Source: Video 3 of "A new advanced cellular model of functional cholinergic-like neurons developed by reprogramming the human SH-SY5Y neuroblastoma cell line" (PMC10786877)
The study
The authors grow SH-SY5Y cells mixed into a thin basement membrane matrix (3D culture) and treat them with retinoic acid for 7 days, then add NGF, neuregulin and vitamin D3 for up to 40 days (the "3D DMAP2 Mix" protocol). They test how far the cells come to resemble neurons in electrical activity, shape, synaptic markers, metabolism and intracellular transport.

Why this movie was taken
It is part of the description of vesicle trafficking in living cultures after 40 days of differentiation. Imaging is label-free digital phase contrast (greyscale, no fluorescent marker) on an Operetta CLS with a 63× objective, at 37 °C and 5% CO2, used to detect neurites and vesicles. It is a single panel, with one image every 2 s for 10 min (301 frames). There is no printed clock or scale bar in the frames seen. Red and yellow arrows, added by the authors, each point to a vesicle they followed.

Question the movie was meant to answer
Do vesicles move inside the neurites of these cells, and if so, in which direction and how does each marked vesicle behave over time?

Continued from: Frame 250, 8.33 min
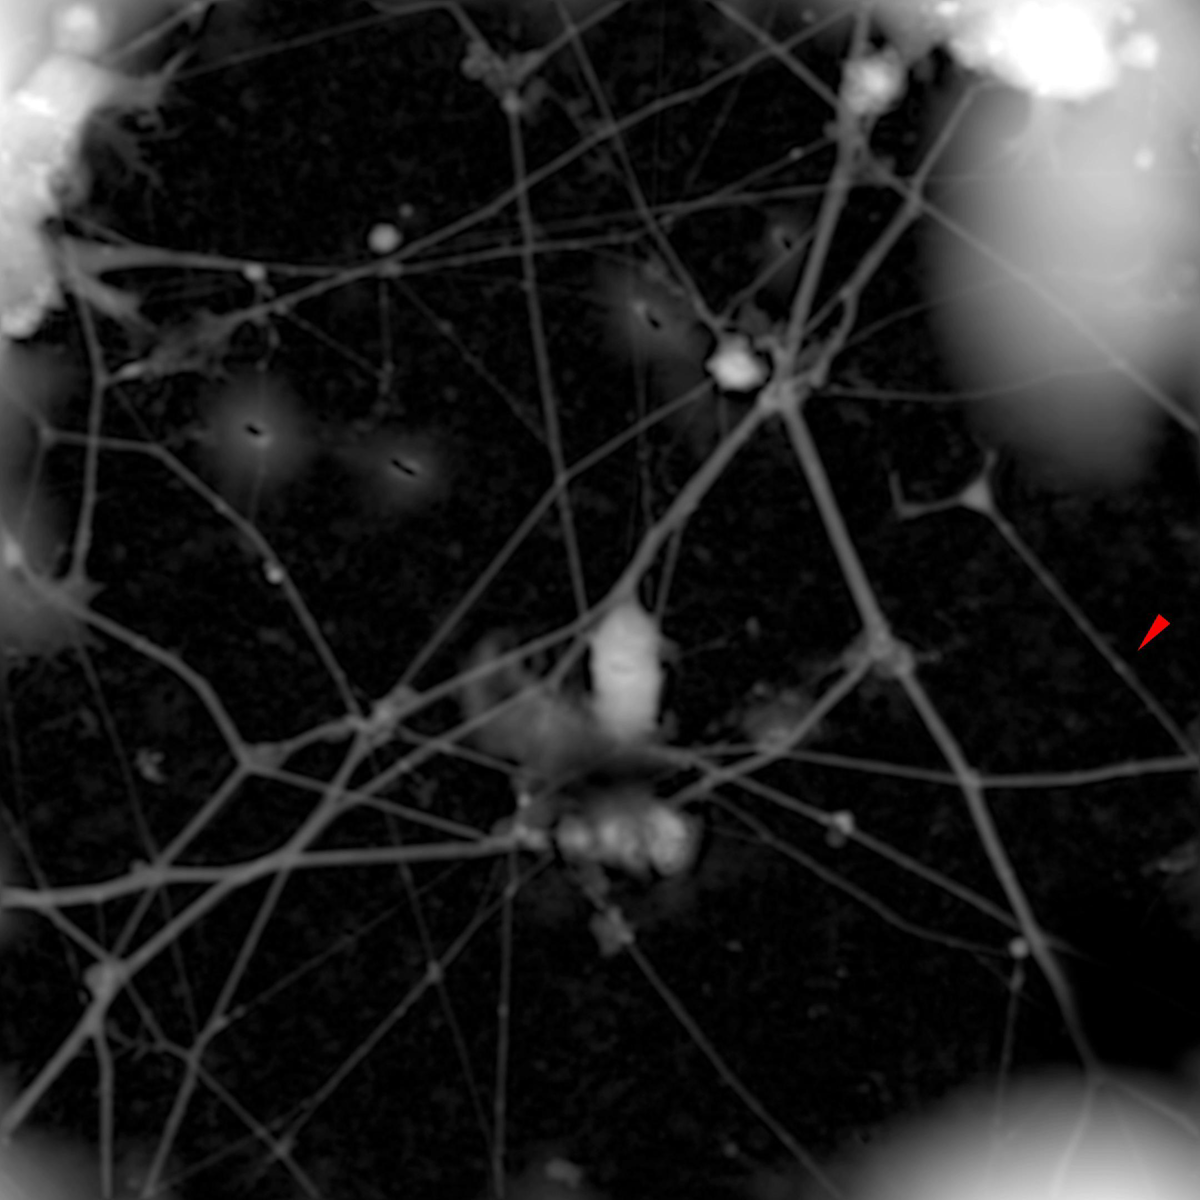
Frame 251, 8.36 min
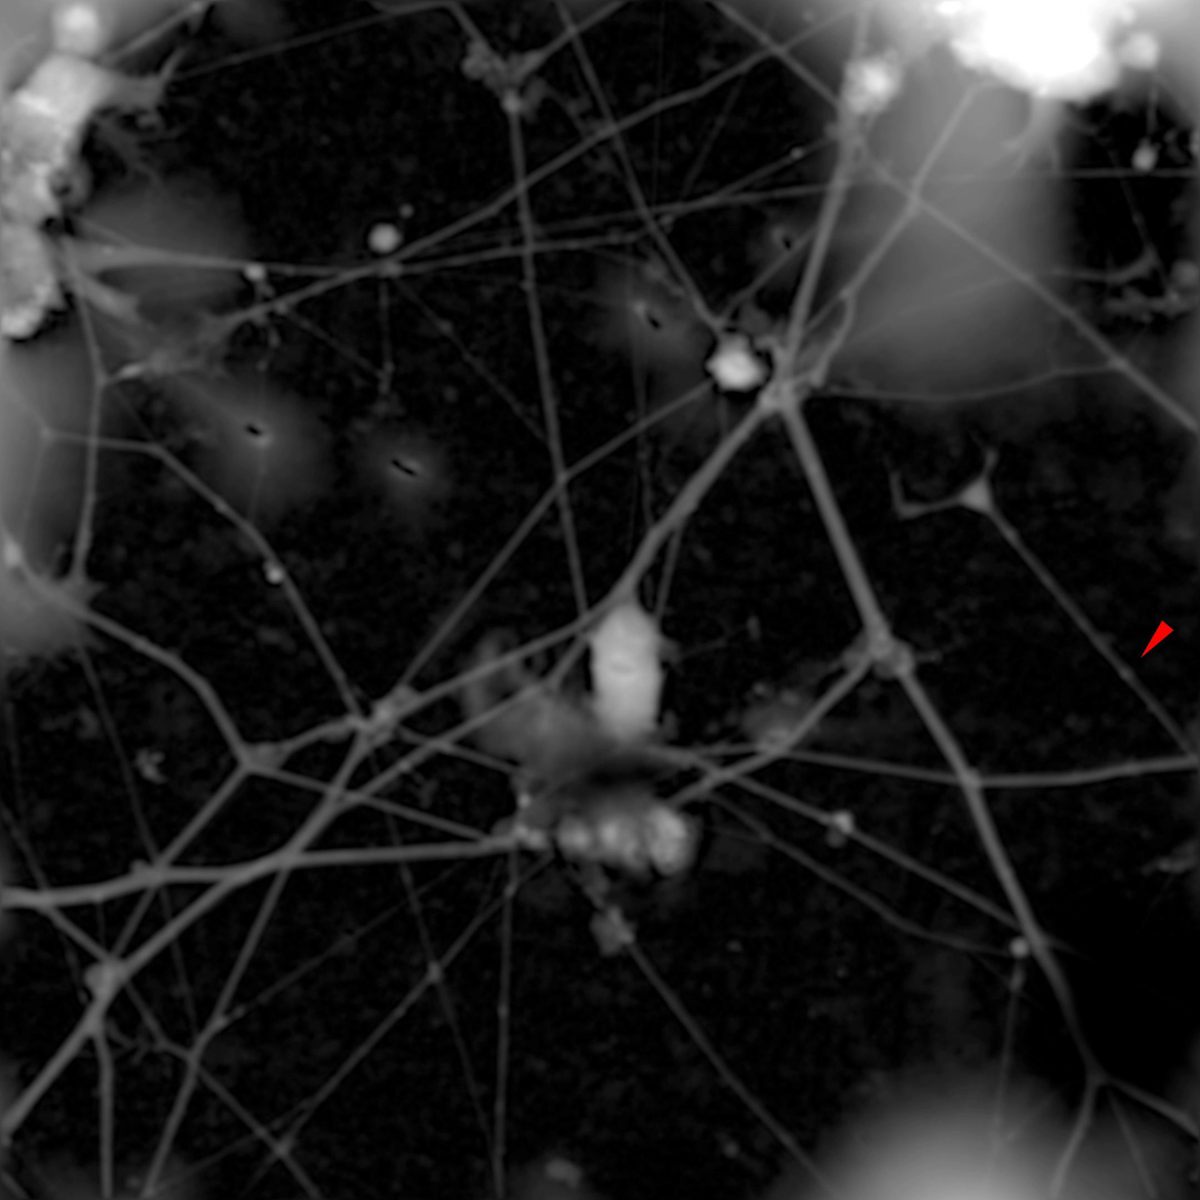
The red-arrowed vesicle makes its largest step of this burst, again down the shaft and away from the triangular ending. The second bead steps about as far in the same 2 s. The swelling that lies between them does not move, so this is transport of both cargoes along a stationary shaft, not a shift of the neurite. That both speed up together suggests, without proving, that something they share, such as the local track or shaft tension, has changed.

The ending's body, bent lateral arm and upright limb keep their positions.

Near the upper-right clump, the shifting out-of-focus glow uncovers the curved process and fringed neurite edges toward the right margin, and the long neurites crossing there keep their courses. Their immediate reappearance supports masking, not withdrawal or regrowth.

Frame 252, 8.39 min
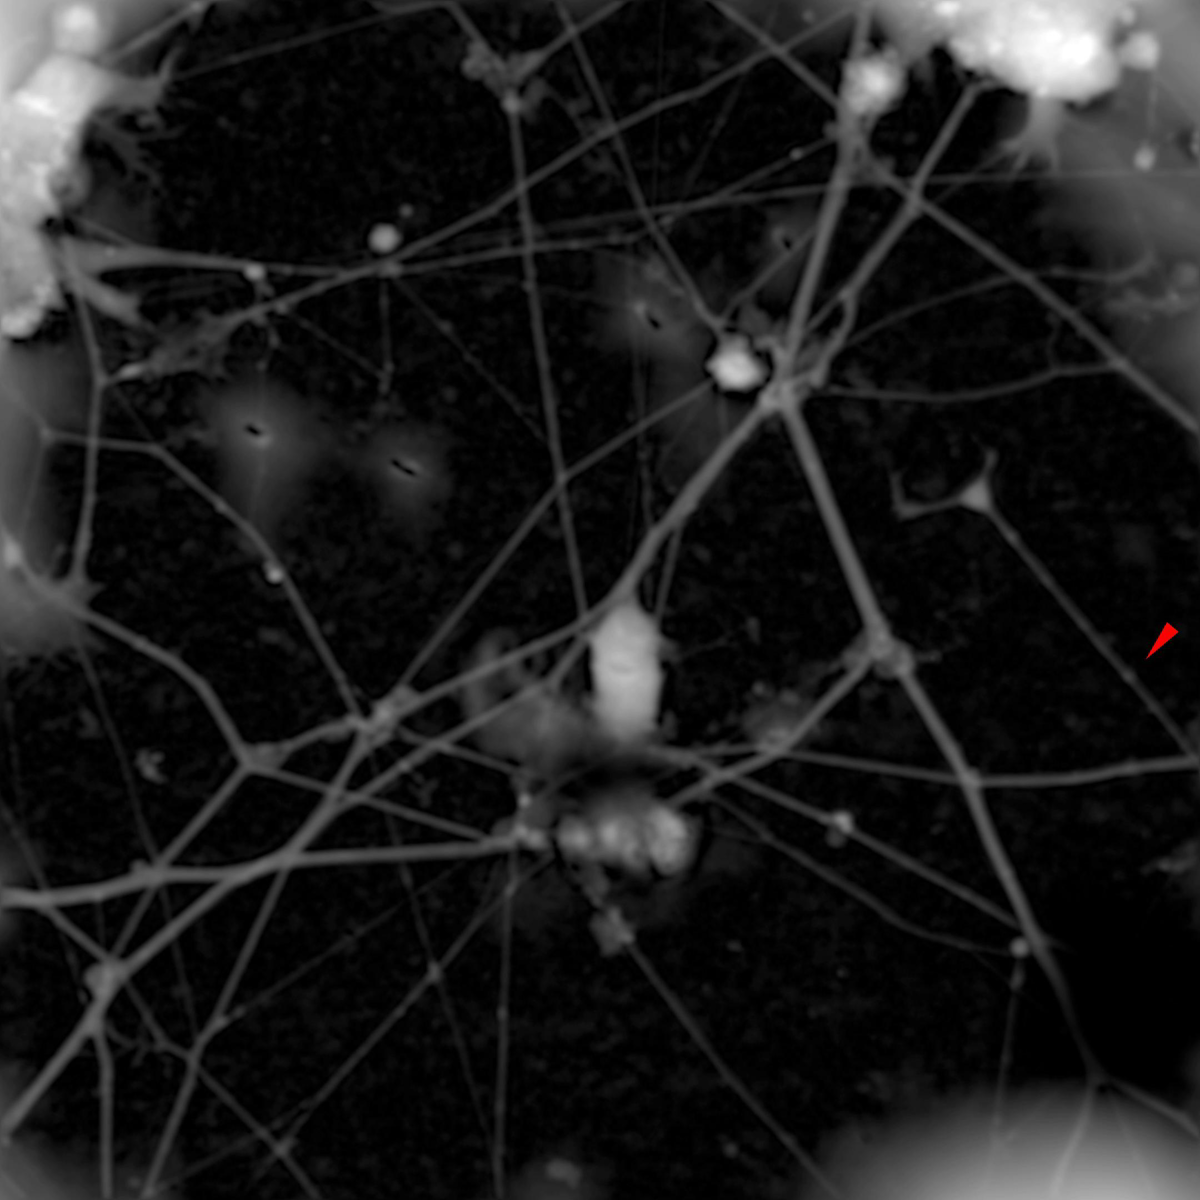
The burst is slowing. The red-arrowed vesicle moves only slightly farther down the shaft, away from the triangular ending, after its large previous step. The small bead just behind it on the ending's side, the second cargo, also advances only a little. This bead is not a fixed varicosity: it has moved steadily away from the ending over the past several frames, while true fixed swellings on the same shaft kept their places. The ending and its bent lateral arm are unchanged.

Below the upper-right clump, the out-of-focus glow clears and the spiky fringe is visible again, with the neurites there on their former courses. This supports the earlier reading that the fringe was masked, not withdrawn.

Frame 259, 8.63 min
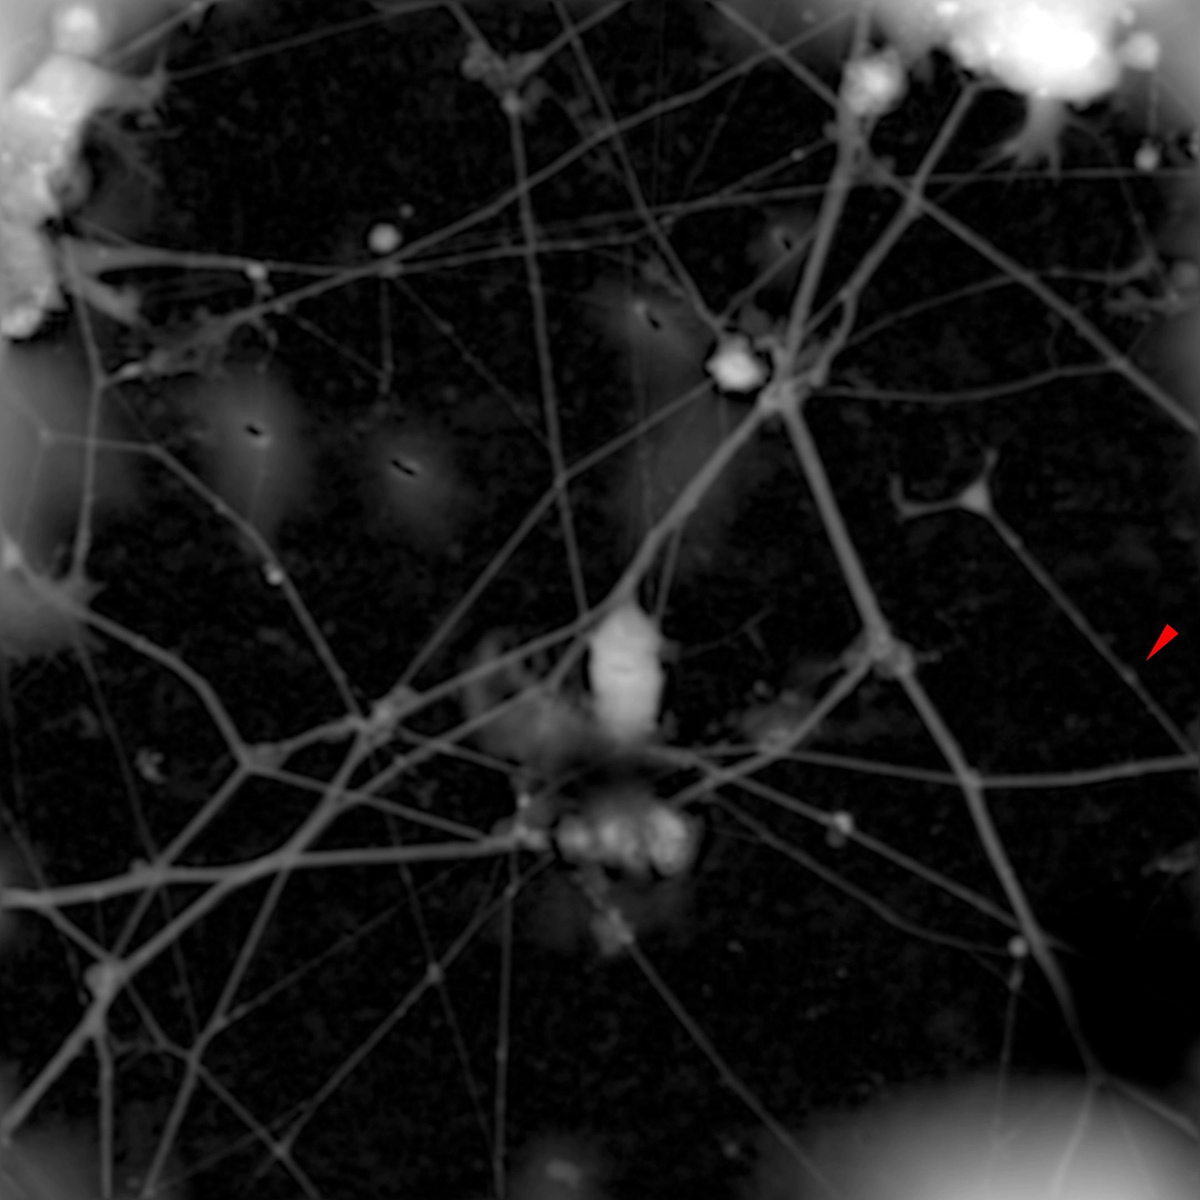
Both cargoes in the shaft come to a stop, one after the other within seconds. The red-arrowed vesicle gains only a sliver of distance from the triangular ending until about 8.5 min and then stands still. The second cargo, nearer the ending, moves a little farther and halts at about the same time. Their run since about 8.3 min was thus a short burst shared by both.

Each may be tethered, obstructed or held between opposing motors. Stopping almost together could be chance, but it could also mean that conditions along the shaft, such as the state of its microtubules or its energy supply, act on both; nothing here separates these.

The ending's body stays anchored, while the upright limb on its lateral arm looks slightly shorter and blunter, perhaps an early retraction. The surrounding tracts hold their courses, so the stall isn't part of a wider change in the network. Below the central clump, another cargo meanwhile runs on away from the tract.

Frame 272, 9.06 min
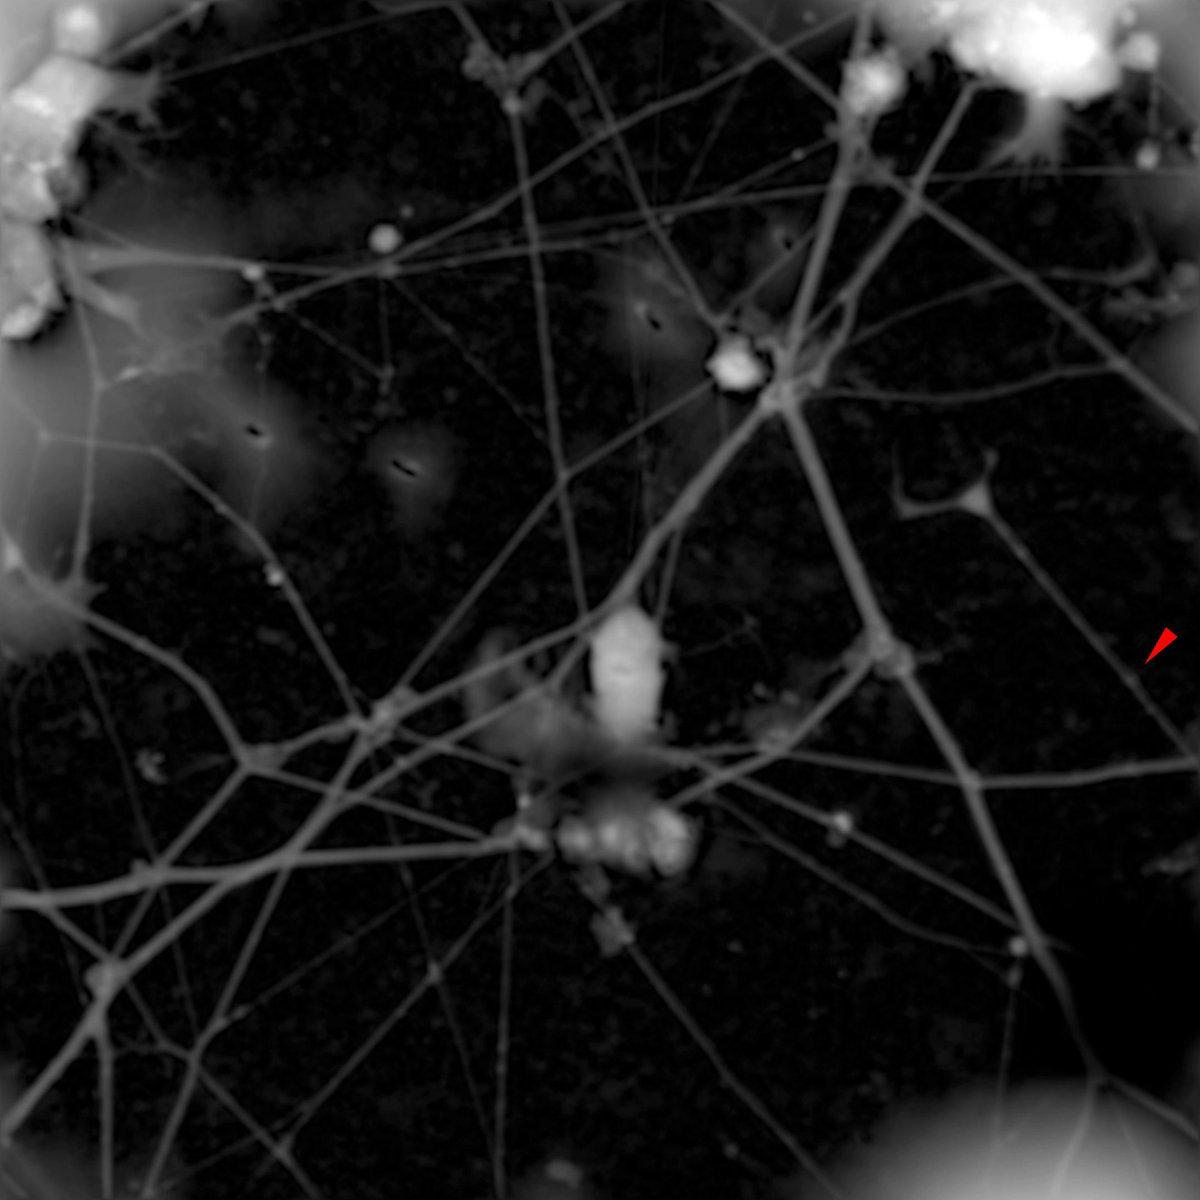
The two cargoes in the shaft come out of their stall at different paces. From about 8.9 min the second one, nearer the ending, moves on clearly down the shaft, away from the triangular ending. The red-arrowed vesicle remains nearly stalled, starting at most a very slow creep at the same time. It has made almost no net progress for roughly 40 s, much longer than the halts seen earlier. The slight backward shift of both before 8.9 min is no larger than that of fixed swellings on the shaft, so it isn't a reversal.

So the second body is genuine departing cargo, and whatever held it has released. The first is probably still tethered, blocked or held between opposing motors; nothing here separates these.

The ending keeps working at its edge. The upright limb on its lateral arm becomes longer and thinner, so its blunting was at most brief. The fringed sheet beside the left clump is veiled by out-of-focus glow in the last few seconds, probably not withdrawn, since nearby neurites keep their courses.

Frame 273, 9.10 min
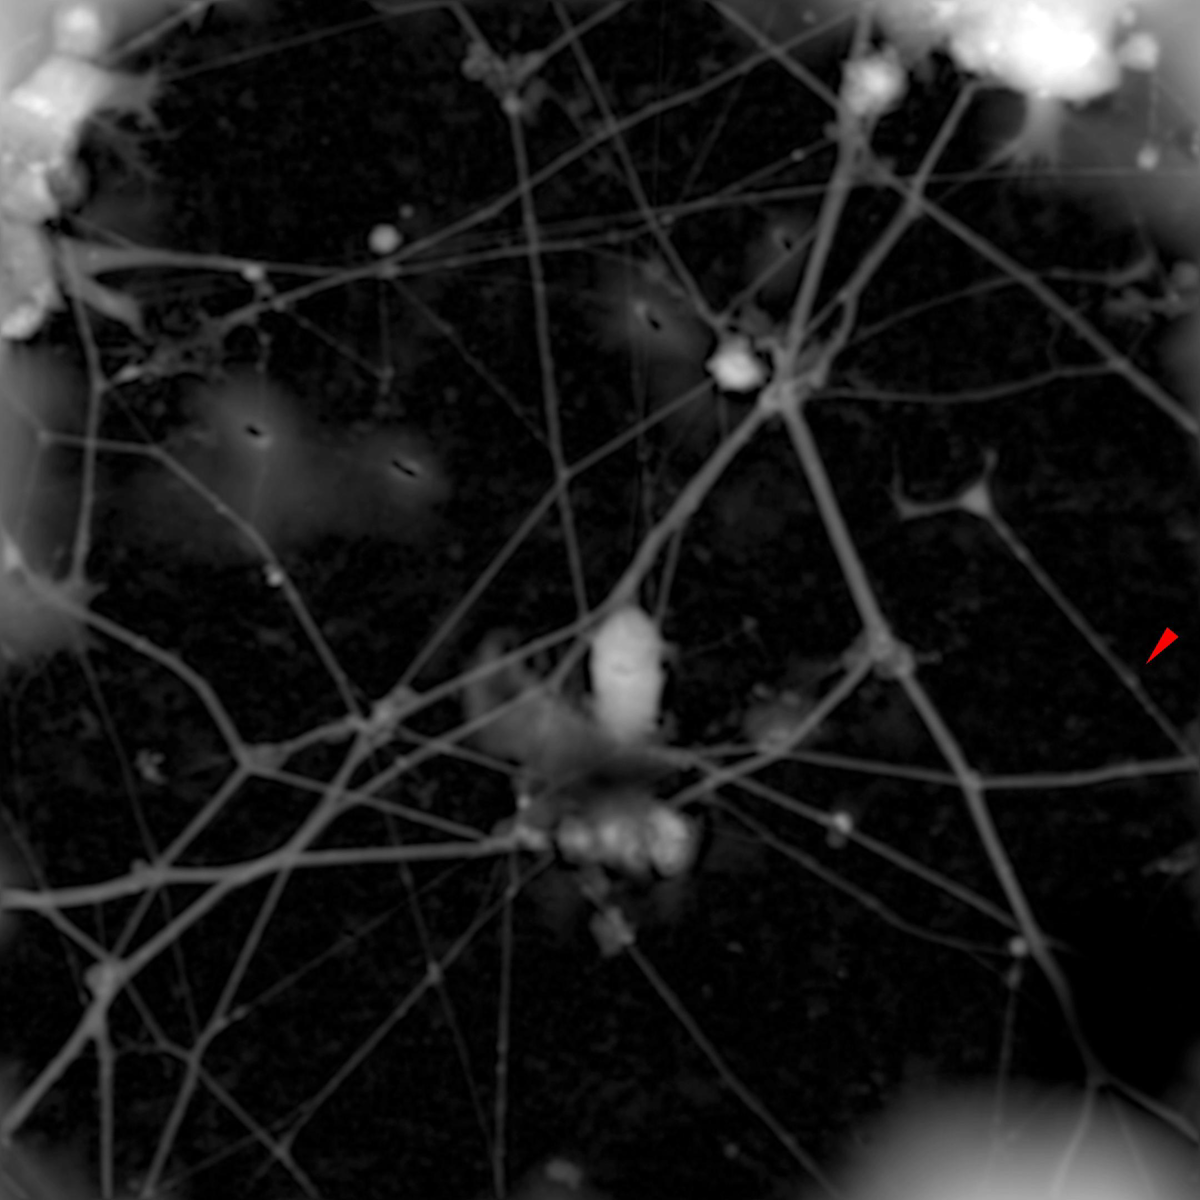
Neither cargo moves measurably in these 2 s. The red-arrowed vesicle has gained very little ground for about 40 s, yet it hasn't slipped back toward the triangular ending beyond the shaft's own slight shifts. Cargo with no hold on its track would be expected to jitter back and forth, so it is probably still attached or wedged in place, although faint contrast could hide small movements. The ending and the upright filament on its lateral arm are unchanged.

Beside the left clump, the out-of-focus glow lifts and the fringed sheet reappears along its neurite, with lacy edges and small gaps, while the neighbouring neurites and their swellings hold their places. This confirms that the sheet was veiled, not withdrawn. Its ragged outline fits a lamellipodium-like expansion with fine protrusions gripping the matrix, but a single unveiling cannot show whether it is advancing or retracting.

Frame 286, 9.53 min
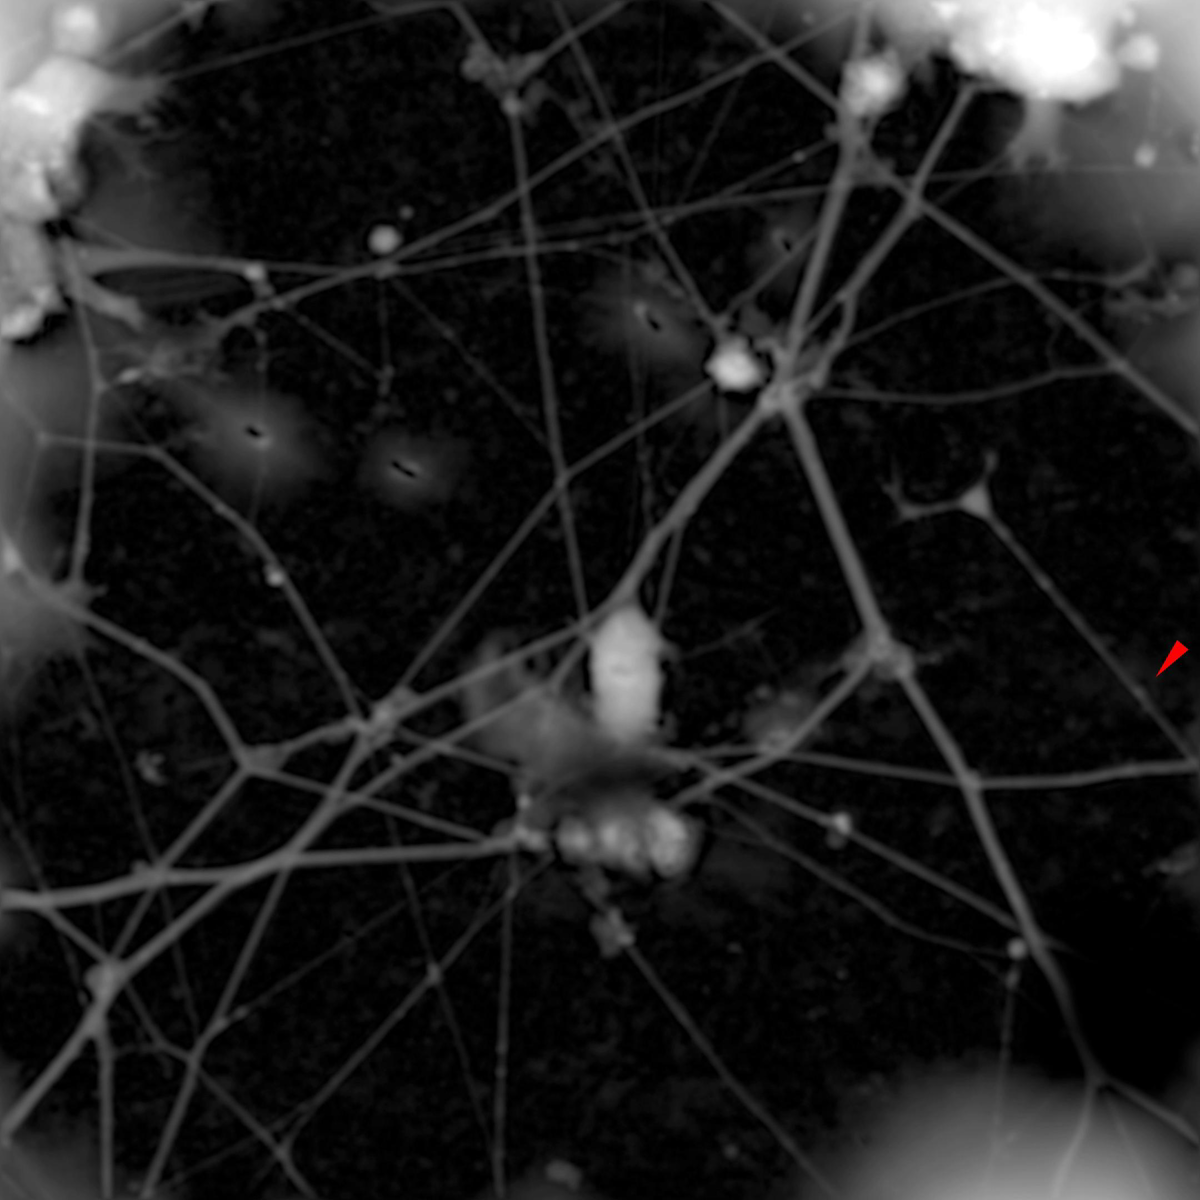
Both cargoes move down the shaft, away from the triangular ending, but with different gaits. The red-arrowed vesicle creeps on continuously and slowly, with a clearer advance toward the end of the interval. Its stall was therefore reversible: the vesicle was not permanently wedged, and its motors either stayed loaded or re-engaged once a tether, obstacle or opposing motors gave way. The second cargo moves slowly at first, jumps ahead within a few seconds at about 9.3 min, then slows again, covering more than twice the distance of the first. Their gap shortens, so they aren't being carried by a common stretch or pull of the shaft.

Meanwhile the body of the ending stays anchored while the upright filament on its lateral arm fades and sprouts a short side branch, mainly from about 9.4 min. This looks like real turnover of fine protrusions, probably actin disassembly in one place and new growth in another. As the body and shaft don't shift with it, it is unlikely to be driving either cargo.

